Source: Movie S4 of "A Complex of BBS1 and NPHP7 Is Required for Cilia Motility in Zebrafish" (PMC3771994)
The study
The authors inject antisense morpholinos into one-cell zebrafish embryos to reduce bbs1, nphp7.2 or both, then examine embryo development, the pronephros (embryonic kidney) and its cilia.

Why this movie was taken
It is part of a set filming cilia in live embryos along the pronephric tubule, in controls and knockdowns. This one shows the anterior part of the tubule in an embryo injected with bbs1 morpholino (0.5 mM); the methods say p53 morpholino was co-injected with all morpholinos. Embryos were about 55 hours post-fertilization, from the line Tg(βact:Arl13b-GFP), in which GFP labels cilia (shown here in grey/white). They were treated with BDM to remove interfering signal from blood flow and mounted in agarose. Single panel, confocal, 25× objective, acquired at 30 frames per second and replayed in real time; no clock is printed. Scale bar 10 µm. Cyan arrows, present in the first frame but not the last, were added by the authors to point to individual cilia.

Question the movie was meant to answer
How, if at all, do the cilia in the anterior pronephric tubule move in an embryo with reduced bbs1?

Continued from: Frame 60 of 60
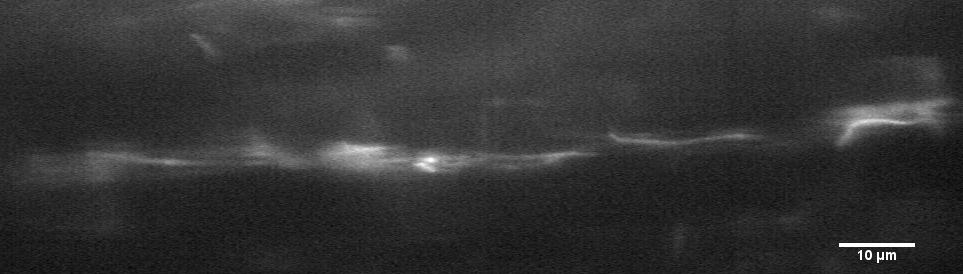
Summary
Pronephric tubule cells extend cilia into a shared lumen, where dynein-driven doublet sliding bends them to help move fluid. In this bbs1 morphant, cilia still form and carry Arl13b-GFP in a slim file. One cilium, in the bundle beyond the isolated cilium, bends strongly from the first two frames on. A bend repeatedly shifts to its nearly fixed end, tightens into an elbow and is replaced by another. Two bends sometimes coexist, which fits a travelling wave with a wavelength of about 5–6 µm. Bends return every five to six frames until about 0.5 s, then about every four frames until 1.97 s. That is an apparent 7.5 Hz, or about 22.5 or 37.5 Hz if the 30 Hz sampling aliases it, so true rate and wave direction stay unknown. Two other places move feebly: a faint cilium leaving the forked cluster swings by up to 0.4 µm at an apparent 3.6 Hz, and a hazy stretch beyond the tuft flickers near 7 Hz. Everything in view also sways together by about 0.3 µm at 2.65 Hz, probably a heart pulse that BDM did not fully stop (embryonic hearts at 48–72 hours run at about 2.3–2.9 Hz [PMC13262856]). Apart from that sway, the isolated cilium changes shape by less than 0.05 µm and the forked cluster keeps its outline. Fluid flow was not measured.

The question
The movie shows uneven, mostly poor motility. One cilium beats rhythmically, as frames 13, 26, 48 and 60 show by its step and elbow forms; the isolated cilium keeps almost the same shape in those frames and in frame 1. About 7% of the bright ciliary signal oscillates strongly at apparent rates above 6 Hz, nearly all of it in the moving bundle. By the same measure, roughly half does in three control movies of this set (Movies S1, S2 and S13), about 20% in a lower-dose bbs1 morphant (S16), and almost none in a second 0.5 mM bbs1 morphant (S5). That supports impaired motility at this dose, though each movie is one stretch of tubule, not all from the same level. The moving cilium's apparent rate lies within the range of the controls, so its rhythm is not obviously abnormal. Camera-locked beating is not fully excluded, and without a knockdown measurement or rescue the stillness cannot be pinned on Bbs1 loss.

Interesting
1. The isolated cilium stays bent and rigid, undisturbed by the beating bundle about 10 µm away. It could be locked by attached dyneins or crosslinks, or held by the lumen wall. The stillness is fairly certain; the cause is a guess. Filming at 200 Hz or more, laser-cutting the cilium and imaging axonemes by electron microscopy would help.

2. The moving cilium's rhythm shifts at about 0.5 s, then stays steady. Dynein control may have settled into another state, slower or faster depending on aliasing; illumination is another possible cause. I am moderately sure of the shift. Longer, faster recordings at several light doses, with controls, would test it.

3. The isolated cilium spans about 20 µm, long for a zebrafish motile cilium. It is brighter toward both ends than in the middle, and the authors put two arrows on it, so it may be two cilia end to end. Alternatively it is overgrown: extra Arl13b lengthens cilia in Kupffer's vesicle from 6.4 to 9.5 µm and reduces their beat amplitude [PMC5383854], and this line expresses Arl13b-GFP, as control siblings from the line would. Confidence is low. Basal-body labelling, sparse ciliary labelling and length measurements in controls and bbs1-rescued morphants would distinguish these.

